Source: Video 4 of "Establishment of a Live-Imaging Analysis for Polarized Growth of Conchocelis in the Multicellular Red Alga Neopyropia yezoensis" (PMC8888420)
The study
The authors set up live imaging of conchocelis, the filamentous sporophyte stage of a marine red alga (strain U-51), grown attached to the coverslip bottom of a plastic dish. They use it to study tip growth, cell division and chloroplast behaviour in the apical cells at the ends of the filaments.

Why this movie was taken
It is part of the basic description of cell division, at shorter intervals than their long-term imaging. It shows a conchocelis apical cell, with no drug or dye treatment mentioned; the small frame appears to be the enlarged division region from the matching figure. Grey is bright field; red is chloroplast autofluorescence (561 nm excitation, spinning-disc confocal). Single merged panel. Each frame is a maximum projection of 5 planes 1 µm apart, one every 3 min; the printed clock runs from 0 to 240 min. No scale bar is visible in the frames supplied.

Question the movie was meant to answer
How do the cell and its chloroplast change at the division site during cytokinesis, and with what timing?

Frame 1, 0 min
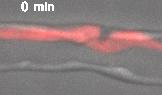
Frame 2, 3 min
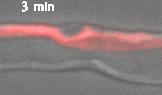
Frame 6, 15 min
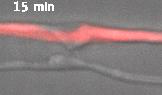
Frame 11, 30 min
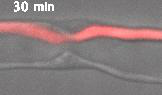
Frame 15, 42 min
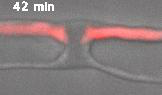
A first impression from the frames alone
A cytoplasmic accumulation seems to slide along the cell, overshoot the division plane and come back. Seen: at 0 min the pigment-free pocket beside the plastid and the thickening on the opposite wall both lie on the side that later holds the wrapping plastid. By 3 min both have shifted the same way along the cell. The opposite-wall swelling passes the later septum position by 12-18 min, by up to roughly half a cell width. It then returns and peaks at the plane by 27-33 min. The pocket stays near the plane from 3 min. Inference: a loose collar of cytoplasm, or a nucleus carried in it, may search along the axis before it is fixed, with the plastid-side part settling first. If so, the plane is corrected during a search and not simply fixed from the start. Separate packets seen at different times could mimic one moving body.

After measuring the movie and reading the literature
Several cytoplasm lumps wander, not one collar
Before one red-alga cell divides, lumps of cytoplasm appear at changing places along its side wall, but several are present at once, so the movie does not show a single collar sliding past the division site and coming back.

What could not be tested comes first: no movie marks the nucleus, 3-min sampling cannot follow a lump's identity, and no movie shows division with cytoskeletal drugs. A test that the division site was occupied from the start came out negative for the first 9 min (p=0.26).

A dividing conchocelis cell has a large vacuole, so its cytoplasm is a thin layer on the side walls. The first reader saw a thickening start on one side of the future septum, pass to the other and come back, and proposed that the cell searches for its division plane.

In this one cell, lumps really do appear at those places. The brightest is at x=122 at 0 min and 97-99 at 3 min, then 51-57 in 3 of 3 frames from 12 to 18 min; by 21-27 min it is closer to the plane, and the septum forms near 72. The largest offset is about 2.4 um, half a cell width. The same test outside the cell found none in 81 frames.

The path is not shown to be that of one body. Two or more peaks coexist in 6 of the first 6 frames by at least one measure, securely at 0 and 3 min; at 12 and 15 min they could be one uneven swelling. No crossing is seen, and bright material is off the plane again at 30 min. Against my reading, the centroid of the protruding material does go right, left and back. After division, lumps keep changing place on the right wall, and in Video 2 a pigment-free pocket moves along a growing tip cell. Moving lumps are therefore not special to site choice in these cells.

Some convergence is real here: the left lump lies near the plane by 21-27 min, and the plastid-side dent is at 60-72 in 11 of 11 frames from 3 min. In Video 5, 1 of 1, one wall has FM1-43 membrane at the site from 40 min and the other only from about 110 min, but the offset shrinks when the plastid mask is widened. Fig. 6C starts too late to decide.

The paper reports vesicles at the future furrow before ingression; Fig. 4B prints the lumps without comment. Guidance of late material to a marked site is known in moss and tobacco. The observation is partly right; the search interpretation is not supported. Faster 3D imaging with a nuclear marker would decide.

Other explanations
(1) A broad zone that narrows, with one wall marked first (about 20%). For: the left lump nears the plane at 21-27 min; pocket at 60-72 from 3 min; Video 5, 1 of 1, top-wall maximum at 66-72 from 40 min while the bottom-wall maximum is off-plane (83, 81, 88, 81, 63, 82, 78; septum 70) from 40 to 100 min and at 66-73 from 110 min. Against: widening the plastid mask pulls those values in (to 79, 75, 80, 67, 66, 77, 74 with 6 px), so plastid edge contributes; changing the bleed-through factor had no effect, since masked pixels are left out and that check says little. Fig. 6C at 0 min shows membrane at matching positions on both walls, but begins too late to test it.
(2) One collar sliding, overshooting and returning (about 8%). For: order right, left, near the plane; the centroid (93 to 59 to 72 px) follows it. Against: coexisting peaks, no crossing seen, off-plane again at 30 min.
(3) A nucleus carried along the axis (about 5%): no marker, no distinct nucleus-shaped body, only 5 planes.
(4) Cytoplasm or plastid rotating through focus (about 7%): could change lump brightness; no red signal goes with the lower-wall lumps before 45 min, which excludes plastid but not cytoplasm.
(5) Drift or repeated frames: not the cause.

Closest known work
Nearest opened: PMC8888420, the source (passages; Figs 1, 3, 4, 5, 6). Same organism, movie and process; membrane gathers at the future furrow before ingression. Left as new: only a description, in 1 cell, of several wall lumps before division, and a weak hint (2 cells) that the two walls gather material at different times.
PMC4171706 (opened, passages): moss and tobacco; myosin VIII and actin guide the phragmoplast to a pre-determined cortical site. Same: late material brought to a marked site. Differs: phragmoplast, outward growth, molecular markers.
PMC9454478 (opened, passages): same alga, asymmetric apical division; passages found say nothing on site selection.
PMC7169423 (listing only): unicellular red alga, furrow then abscission.
No listing in 7 searches describes a searching cytoplasmic collar in a red alga; older electron microscopy is mostly outside this collection.

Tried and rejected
Brightest-peak tracking: jumps up to 56 px per frame, not one track. Protruding centroid (93, 92, 75, 73, 62, 63, 59, 77, 74, 72 px, 0-27 min): follows the claimed overshoot and return, so it went against my reading; each value averages separate lumps. Resident-bump claim: tested by shuffling, not shown for 0-9 min, withdrawn. Late right-wall shuffle control: positive at the window edge, so the test cannot tell a biological bump from fixed wall shape. Horizontal registration: biased between early and late frames, used only within frames 1-12. FM1-43 from merged colour: blocky compression, redone from the 488 and 561 panels. Bright-field kymograph of Video 5: too weak.

